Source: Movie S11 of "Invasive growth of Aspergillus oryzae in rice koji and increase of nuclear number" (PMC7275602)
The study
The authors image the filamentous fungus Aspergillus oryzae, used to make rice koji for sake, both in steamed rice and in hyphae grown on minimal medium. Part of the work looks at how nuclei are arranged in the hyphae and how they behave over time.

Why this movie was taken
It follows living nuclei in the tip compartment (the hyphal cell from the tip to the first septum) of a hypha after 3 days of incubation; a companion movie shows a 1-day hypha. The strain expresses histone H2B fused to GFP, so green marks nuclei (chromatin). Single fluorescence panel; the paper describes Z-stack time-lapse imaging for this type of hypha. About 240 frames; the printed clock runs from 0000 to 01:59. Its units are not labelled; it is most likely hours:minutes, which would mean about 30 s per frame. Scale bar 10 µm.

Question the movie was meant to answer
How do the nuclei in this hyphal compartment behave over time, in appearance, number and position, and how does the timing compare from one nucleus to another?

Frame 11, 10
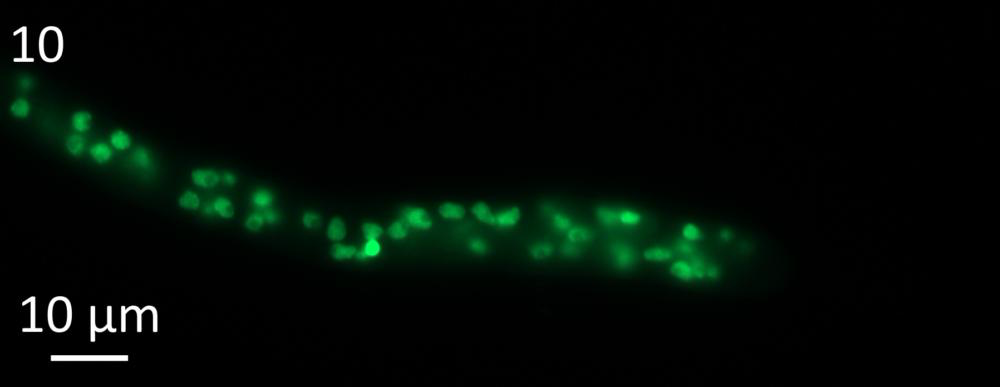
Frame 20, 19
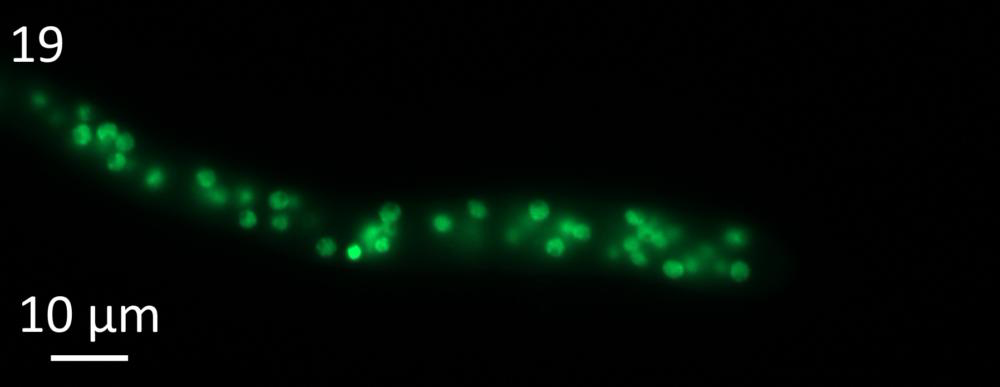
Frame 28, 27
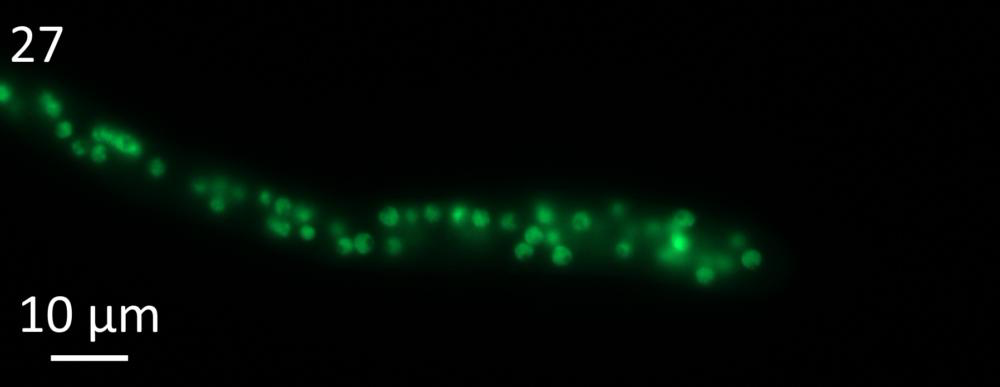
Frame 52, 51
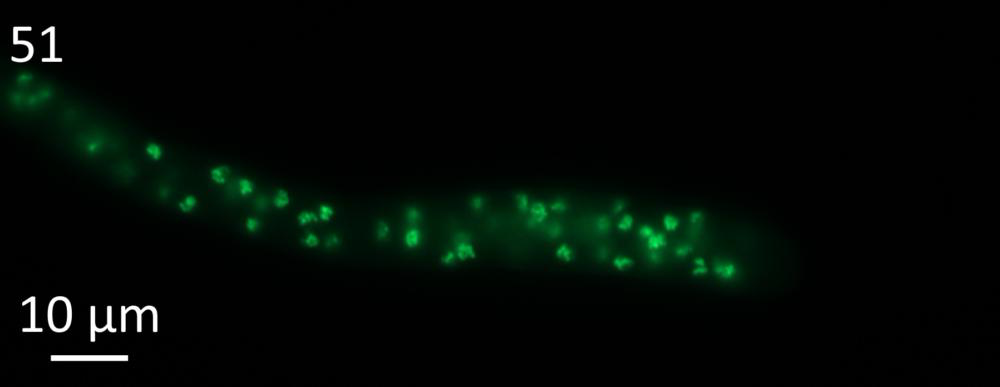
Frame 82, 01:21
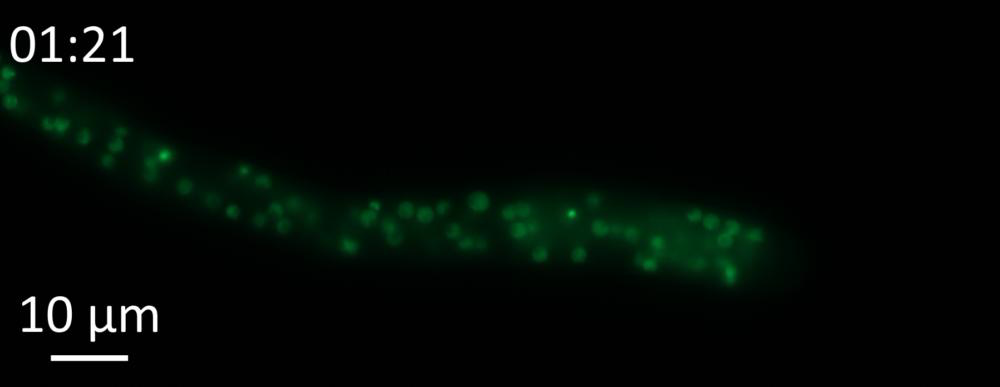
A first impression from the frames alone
Mitotic entry and exit both sweep from tip to rear in about one to two clock units. Frames: nuclei near the tip become lobed at 48-49 while rear nuclei are still mottled. Sisters separate near the tip at 52 and at the rear by 53-54. Both depths show the same order. Inference: about 90 µm in 1-2 units is roughly 45-90 µm/min if the units are minutes. Passive diffusion of a protein over that distance should take several minutes, so a self-amplifying kinase wave, or a pre-set phase gradient with the tip slightly older, is more plausible. Established: parasynchronous mitosis is known in A. nidulans, and cell-free cytoplasm can carry mitotic waves at tens of µm/min. The possible novelty is a tip origin with exit keeping the same lag as entry.

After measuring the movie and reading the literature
Nuclear division sweeps along the fungal thread
In the one thick koji-mould thread filmed, nuclei near the tip enter division about one to two minutes before those about 0.1 mm behind, but in all three comparison divisions scored in two other movies the order runs from rear to tip, so starting at the tip is not a rule.

What cannot be tested comes first. There is one 3-day hypha, one mitosis and one frame per minute (clock in minutes), so neither the cause of the order nor its generality can be settled here.

In that hypha the nuclei do not divide at exactly the same moment. Nuclei behind the tip are lobed by frame 49, those about 100 um back at 50-51; at frame 53 sister nuclei near the tip are apart, while rear nuclei are still single lobed masses that split one or two frames later. The second half of the file shows the same order, but it is the same event at another depth.

Measurement supports tip-first entry: pooled half-rise of chromatin texture goes from frame 50.5 at the rear to 49.3 at the tip, and a model with a fixed positional offset gives a tip lead of 2.0 min per 100 um. Not every measure agrees. At depth A the rearmost zone is out of order and the delay interval includes zero; nuclear area gives no significant pooled delay; and at depth B the exit estimate is earliest at the rear. Rear nuclei also stay smaller and sharper after mitosis, which inflates any exit lag. The claim that exit keeps the lag of entry is not established.

The comparison movies limit the claim further. In the 1-day A. oryzae hypha, division begins at the rear around frame 23 and reaches the tip around 28-29, although the automatic table is noisy. In two A. nidulans hyphae nuclear GFP escapes broadly rear-first, in one at roughly 22 um per minute; other divisions there were not scored. So tip-first order is seen in 1 of 1 event here and 0 of 3 elsewhere: the finding's own refuting condition, reversed order in other hyphae, is met. A fixed rule that tip nuclei are older does not fit these four events. A coupled signal with a variable start, or small hypha-specific timing differences, both remain. Similarity in speed to mitotic waves in frog extract is not a test.

The source paper calls this event synchronous within 5 min, admits it could not show simultaneous entry, and draws a flat mitosis line for it, but a sloping one for the 1-day hypha. A review already describes a parasynchronous mitotic wave in A. nidulans. This is a new case of a known behaviour. What is left is a lead: a tip-first order in one crowded hypha, to be checked in several 1-day and 3-day hyphae imaged every 5-10 s.

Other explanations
Mechanisms, if the order is real (the movies cannot separate them; about equal odds):
(a) Self-amplifying wave. For: apparent 50-90 um/min is near Xenopus extract entry waves, 54 +- 13 um/min; orderly front in the S9 upper hypha. Against: about 20 um/min there, a different species and marker; no constant-speed or barrier test.
(b) Pre-set phase differences. For: 1-2 min is small beside the roughly 65 min afterwards in which I saw no second division (by eye). Against: a fixed rule that tip nuclei are older fails to predict the 3 of 3 rear-first events.
(c) Diffusion without amplification: the finding's 'too slow' argument is an estimate; not tested.
Alternatives to a real order:
(d) Focus, hypha width or bleaching, about 15%. For: rear texture higher before and after mitosis, mean signal falls 14 to 8.5, depth B exit disagrees. Against: lobed versus separated shape visible in single frames at two depths; entry delay survives a linear position offset. A non-linear or time-varying offset was not excluded.
(e) True simultaneity, as the paper words it, about 5%. Against: frames 53 and 173.

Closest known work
Nearest: PMC7600787 (Syncytia in Fungi; opened): says A. nidulans undergoes a 'parasynchronous mitotic wave' and defines parasynchrony as one nucleus starting and neighbours following linearly. Left as new: only a tip-first order in one 3-day A. oryzae hypha, beside rear-first order in three other events.
PMC7275602 (source; opened): same movie; synchrony within 5 min, sloping line for the 1-day hypha; no tip-first order.
PMC6095493 (opened): A. nidulans division is semi-open and parasynchronous; no direction in passages read.
PMC12456952 (A. oryzae 2025; opened): cites the source for synchronous division with over 200 nuclei; no wave in passages read.
PMC7755385 (opened): Xenopus extract waves, entry 54, exit 32 um/min, and the trigger/phase distinction; different system.
PMC11237086: abstract only, not opened. Clutterbuck 1970: seen only as a reference; older non-open work on A. nidulans waves may already cover direction.

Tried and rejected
Fine/medium contrast per bin: noisy; half-rise failed in depth B. Template shift: clear in A, weak in B. Half-maximum area: not significant for entry or exit when pooled. Cytoplasmic background as an independent clock: rises at about 53-54 in the three tipward zones, flat in the rear of depth A, no usable lag. First S9 path lay off the hypha; corrected path shows the sweep. It is a visible positive case but with a different marker and method, so the main-movie pipeline itself had no separate positive control. Second half of the file as an independent repeat: rejected. 'Exit keeps the same lag as entry': rejected as unproven. General tip origin: rejected, 0 of 3. Blinded scoring was not done.

